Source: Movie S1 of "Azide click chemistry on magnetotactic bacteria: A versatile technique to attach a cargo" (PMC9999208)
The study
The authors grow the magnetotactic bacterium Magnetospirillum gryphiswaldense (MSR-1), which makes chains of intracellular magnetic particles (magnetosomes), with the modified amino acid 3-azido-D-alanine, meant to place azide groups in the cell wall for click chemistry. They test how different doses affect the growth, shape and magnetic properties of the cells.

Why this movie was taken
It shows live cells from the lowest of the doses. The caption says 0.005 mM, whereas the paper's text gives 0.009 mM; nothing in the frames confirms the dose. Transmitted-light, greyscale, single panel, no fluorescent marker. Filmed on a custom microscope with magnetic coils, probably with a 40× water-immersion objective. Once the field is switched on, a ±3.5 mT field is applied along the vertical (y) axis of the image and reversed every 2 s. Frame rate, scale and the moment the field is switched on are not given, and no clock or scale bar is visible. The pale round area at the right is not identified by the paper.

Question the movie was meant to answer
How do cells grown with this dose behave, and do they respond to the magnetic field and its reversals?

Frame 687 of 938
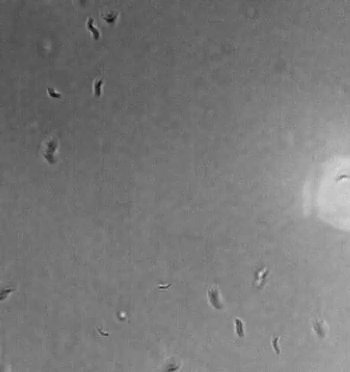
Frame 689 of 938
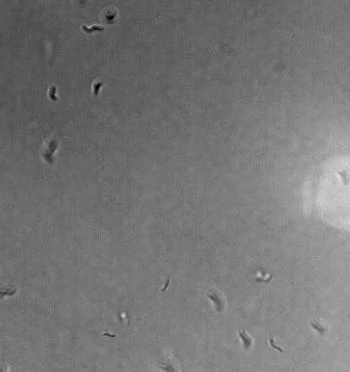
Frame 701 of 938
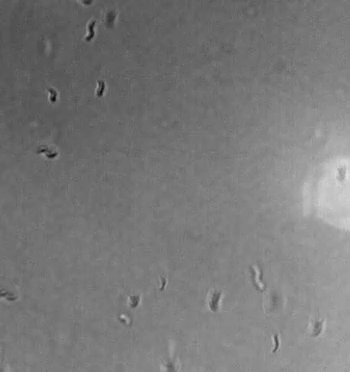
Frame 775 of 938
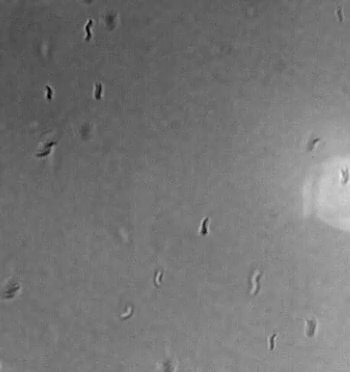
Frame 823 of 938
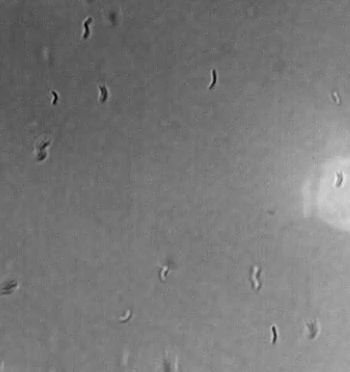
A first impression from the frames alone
One swimmer keeps the same heading through two field reversals while tipping end-on at each. Frames: the cell climbs along nearly one line from about 729, passes end-on near 769-771 and 841-843, and resumes climbing each time (749, 776, 803, 823, 830 and 856 show little sideways shift). Known: torque should turn a working dipole and carry its thrust round with it, as in the U-turning neighbours. Inference: if the body really flips, its flagella must change leading end at about the same moment, twice running. That could be coincidence, a motor switch triggered by the turn, or oxygen sensing holding a preferred direction. The alternative is that the body tips end-on and falls back without exchanging ends, as a weakly magnetic or rolling cell might. Either answer matters: one links field turning to motor switching, the other exposes incomplete flips.

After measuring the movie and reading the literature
Flipped by the magnet, yet it swims on
One magnetic bacterium kept its course through three successive field reversals, and in two of the three its body can be seen to turn end for end, which fits ordinary spontaneous changes of swimming direction that happened to fall near the field reversals.

The limits first. One check failed and one passage stays unresolved. I had used the darker end of the tilted cell to argue that its ends exchange at every passage. Tested on known U-turning cells, an automated form of that measure changed side in only 9 of 17, no better than chance, so I withdraw it as proof. Rotation of the body axis works better: it reads at least 120 degrees in 37 of 61 known U-turns and in 1 of 84 steady swimmers.

The observation itself stands. One spirillum climbed in a lane 18 px wide at 4.25, then 3.15 and 2.56, then 3.18 px/frame, with a halt at 765-773, a slow-down at 837-845, and end-on views at 771 and 843. Followed backwards, it had also kept heading, then downwards, through the reversal near 688. So heading was kept at 3 of 3 successive reversals. The axis turned 173 degrees near 688, plainly within the image, and 174 degrees near 769, where the cell is only just long enough to read. Near 842 it is truly end-on and the measure is blind. In two of three passages, then, the body turned end for end while the course stayed the same, so the leading end changed. That this was a switch of the flagellar motors is inference; no flagella are visible.

Did the turn cause the switch? The counts do not say so. The cell also turned back near 727 with no flip, and the cell linked to it by eye U-turned normally near 611. About four switches in 7.5 s is near the published 0.5/s. Across three movies, switches fell in 12 of 80 reversal windows and 10 of 100 windows between reversals (p=0.36; p=1.0 among faster cells). Against chance: three in a row in one cell, pauses longer than the published halts, and an excess in this movie at the loosest speed limit (7 of 14 against 5 of 66). That excess fades among faster cells (2 of 7 against 5 of 61, p=0.15), where both events are this cell. A chance of 0.06 for three of four switches falling near reversals ignores that the cell was chosen for looking odd.

In mmc3 three more passages look similar, one with a resolved 159-degree turn; mmc4 has no convincing case. The source paper describes U-turns only; the image of Fig. S1 could not be opened. The nearest paper opened already describes cells that rotate on field inversion yet stay in their band. What remains is a single-cell example, not a new mechanism.

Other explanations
1. Motor switch triggered by the turn or field (about 12%). For: 3 successive coincidences, a halt each time, the loose-threshold excess in main. Against: U-turns in 41 of 45 (mmc3) and 20 of 21 (mmc4) scored passages; pooled rate not raised (12 of 80 against 10 of 100); linked cell U-turned near 611; near 688 it had stalled by about 681 while nearly vertical. The decisive test (a labelled pole or flagella, many reversals per cell) cannot be run here.
2. Oxygen sensing holding a heading (about 8%). For: published MSR-1 and M. magnetotacticum cells rotate on field inversion but stay in the band. Against: this cell held 'down' through 688, turned back unaided near 727, then held 'up' through 764 and 840. Oxygen was not measured.
3. Incomplete flip, body tips and falls back (about 5% as an account of the whole). Against: 173 and 174 degrees net rotation in 2 of 3 passages. For: the 842 passage gives 3 degrees and cannot be resolved; the end-asymmetry test failed its control (9 of 17). So it is not excluded for that passage.
4. Two cells joined by the tracker (under 2%). Against: the cell barely moves during each passage and no second cell is beside it.

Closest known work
Nearest: PMC13154873 (opened), which reviews field inversion in MSR-1 bands: some cells rotate 180 degrees yet remain in the band, others leave. Same kind of outcome; there in populations at an oxygen band. Left as new here: one cell followed through three successive reversals, with the end-for-end turn resolved in two.
PMC9365388 (opened): MSR-1 reverses abruptly at about 0.5/s, distinct from magnetic U-turns; no periodic inversion in the passages read.
PMC4077765 (opened): MSR-1 run-and-reverse, halts of 0.11-0.14 s, turn of about 167 degrees.
PMC3861366 (opened): AMB-1 U-turns; notes that magnetospirilla often reverse without magnetic reorientation.
PMC6056624 (opened): Amb0994 affects AMB-1 U-turns, proposed to act through flagella; no kept heading in the passages read.
PMC6817740 (opened): MSR-1 occasionally reverses under a controlled field.
PMC12442639 (opened): no match for reversal or switch.
Murat 2015 (PMC4573727) could not be opened.

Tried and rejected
End asymmetry as proof of exchange: failed its control (9 of 17 end-on U-turners changed side; 12 or 13 of 50 still cells at flips), withdrawn. Axis rotation used instead, with controls; it cannot read the 842 passage or two of three mmc3 cases.
Excess of kept headings in main: not trusted. Of its 7 passages, 2 are this cell; 54 (twice) drifts slowly, with no clear flip at 231; 89 flips late; 177 shows no flip; only 100 also looks genuine, and it too is unresolved end-on. The other counts were scored automatically and not all checked by eye.
Cell swap: rejected. One fixed direction: disfavoured.
A check failed; the clock was redone in a check, where the fold was weak for mmc3, and checked against turning points in a check. Only every second frame was available.

